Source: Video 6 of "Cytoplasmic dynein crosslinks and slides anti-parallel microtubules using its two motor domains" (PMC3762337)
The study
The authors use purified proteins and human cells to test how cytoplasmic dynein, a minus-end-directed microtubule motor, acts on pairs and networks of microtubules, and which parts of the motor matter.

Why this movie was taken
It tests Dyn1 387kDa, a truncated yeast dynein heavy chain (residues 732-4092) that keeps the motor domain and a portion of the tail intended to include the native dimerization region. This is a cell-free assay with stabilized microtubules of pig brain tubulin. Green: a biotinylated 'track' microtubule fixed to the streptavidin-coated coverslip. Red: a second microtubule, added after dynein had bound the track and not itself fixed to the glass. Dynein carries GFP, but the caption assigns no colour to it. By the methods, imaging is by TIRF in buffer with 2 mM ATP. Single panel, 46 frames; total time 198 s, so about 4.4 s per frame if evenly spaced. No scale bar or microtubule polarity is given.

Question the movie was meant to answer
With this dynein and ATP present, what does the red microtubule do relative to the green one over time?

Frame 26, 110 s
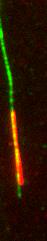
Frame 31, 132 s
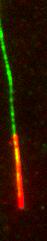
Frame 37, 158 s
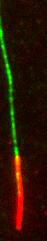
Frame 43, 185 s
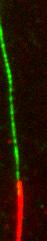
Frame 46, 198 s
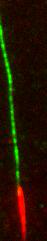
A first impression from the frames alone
The last stub decelerates and turns into a hinge, possibly a dynein-held minus-end to minus-end junction. Seen: the trailing end runs at close to the aligned speed through 172-185 s. It then slows to about half or less from 185 to 198 s with only a short stub left, and does not let go. Between 189 and 198 s the overhang swings to the other side about this stub. Established: dynein steps toward minus ends, and in cells it helps focus microtubule minus ends at spindle poles. Inference: if the pair is antiparallel, as the earlier reading of Video 7 suggests, the two ends meeting here are both minus ends. Motors that run out of lattice on both filaments could change from sliding engine to end tether, leaving a two-filament version of a pole junction with plus ends pointing outward. The movie stops before showing whether the stub releases or persists.

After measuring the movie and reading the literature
Sliding microtubule slows and holds at track's end
In one filmed event a dynein-driven microtubule that has almost slid off its partner drops to under half speed while still attached by a short overlap that contains dynein; the lasting end attachment is already described and plotted in the source paper.

What cannot be tested comes first: this pair carries no polarity marks, the movie ends at 198 s, and it is one event. Why the microtubule slows, and whether both meeting ends are minus ends, is inference.

What is seen. A free red microtubule is driven along a fixed green one by truncated yeast dynein. The trailing end moves at 4.3-5.5 px/frame over frames 39-43, then at 1.9, 1.5 and 2.3, the slowest stretch since the pair aligned (z about -2.8 against 30 earlier steps). Drift is about 0.05 px/frame. Some 10 px of overlap remain. The hinge is over-read: the overhang jumps by about 9.5 degrees between frames 44 and 45, but the stub turns about 1.5 degrees. A bent microtubule straightened in line with a held end.

The most useful finding is that Video 7 is the same event with dynein displayed: 28 of 28 frames match frames 19-46. Dynein is in the stub to the last frame and sat at the track tip before the red end arrived. One patch moves toward that tip at 0.45 px/s while the red slides at 1.13, and continues that way on bare track for four frames. With the paper's antiparallel rates for a related dimer, a minus-end to minus-end meeting is likely, about 80%. But single motors of this construct reverse inside overlaps, so one patch is weak evidence.

Causes. Stub GFP rises through the slow phase (ratio 0.46 to 1.11), which hints at crowding. Against that, tip GFP was higher at frames 30-32 while sliding was fast, and two of the three single steps are near noise. Motor depletion is not favoured by speed, which does not follow overlap before the slow phase (Spearman -0.02, n=14). A chance pause remains open.

Repeats. A held end is seen in 1 of 2 other events (Video 4; not Video 3). Slowing beforehand is cleanly seen in neither.

In print. The paper reports microtubules swivelling at the track end, and Figure 3G plots it for this construct, holding about 95 s by my reading. The step to spindle poles is disfavoured for the minimal motor: GST-hDyn did not rescue pole focusing. Nearest relatives are PRC1-Kif4A stalling and NuMA-dynein gathering of minus ends.

Verdict: real slowdown in one event, over-read hinge, likely but unproven minus-end junction; the attachment is already in the paper.

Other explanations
1. Motor depletion: too few motors in a short overlap (about 30% as main cause of slowing). For: summed overlap GFP falls 1931 (frame 37) to 426 (frame 43). Against: before the slow phase speed does not depend on overlap (Spearman -0.02, n=14, frames 29-43; 0.43, p=0.09 with the slow phase), and GFP in the stub does not fall during the slow phase.
2. Motors stalled or crowded at minus ends (about 30%). For: tip GFP present beforehand; it rises 37 units over frames 43-46, against at most 16.5 in any earlier three-step window; tip/reference ratio 0.46 -> 1.11. Against: two of the three single-step rises (17 and 20) are near the usual step SD of 15; the level at frame 46 (74) is still below that at frames 30-32 (93-99), when sliding was fast, so amount alone does not brake; bleaching and TIRF depth are uncontrolled.
3. Chance pause, or overhang touching glass (about 40%). For: one event, uneven speed before, bent overhang. Against: slowest stretch of the aligned run, and the overhang moved during it.
4. Parallel pair, so not both minus ends (about 15-20%). Against: base rates and the patch. For: polarity unmarked.
5. Surface-bound dynein by the track tip does the holding (about 10%). Against: the GFP lies along the track/stub line.
6. Drift, threshold or display artefact (below 3%): excluded.

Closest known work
Nearest: PMC3762337 (source; opened). Same: antiparallel sliding by minimal dynein ending in a held, swivelling end, plotted for this construct. Left over: the short slowdown before arrival and visible stub dynein, in 1 event.
PMC6200392 (opened at passages): PRC1-Kif4A slides antiparallel MTs at constant speed, slows, and stalls when end-tags collide, with a stable overlap. Same shape; differs in plus ends, kinesin and crosslinker.
PMC11812572 (opened at passages): NuMA with dynein/dynactin brings minus ends to minus ends, with dynein accumulated at the immobilized minus end. Same geometry; differs in needing NuMA and adaptors.
PMC5706958 (abstract only): NuMA targets dynactin to minus ends in cells.
PMC6037785 (abstract only): HSET forms minus-end asters only with soluble tubulin.

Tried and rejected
Drift, threshold choice and focus as causes of the slowdown: rejected. Video 7 as a replicate: rejected, same event. Free pivoting about the stub: not supported. Speed falling in proportion to overlap: no relation before the slow phase (Spearman -0.02, n=14). Transport polarity from GFP on the overhang: too faint. GFP correlation along the track: peak at 0 to +1 px, slight tip-ward skew, not used alone. Video 4 end-tracking after frame 54 fails intermittently because of a crossing track and another red MT; only the visible hold at frames 57-62 is used, during which the overhang stays near 18 deg and does not swivel.

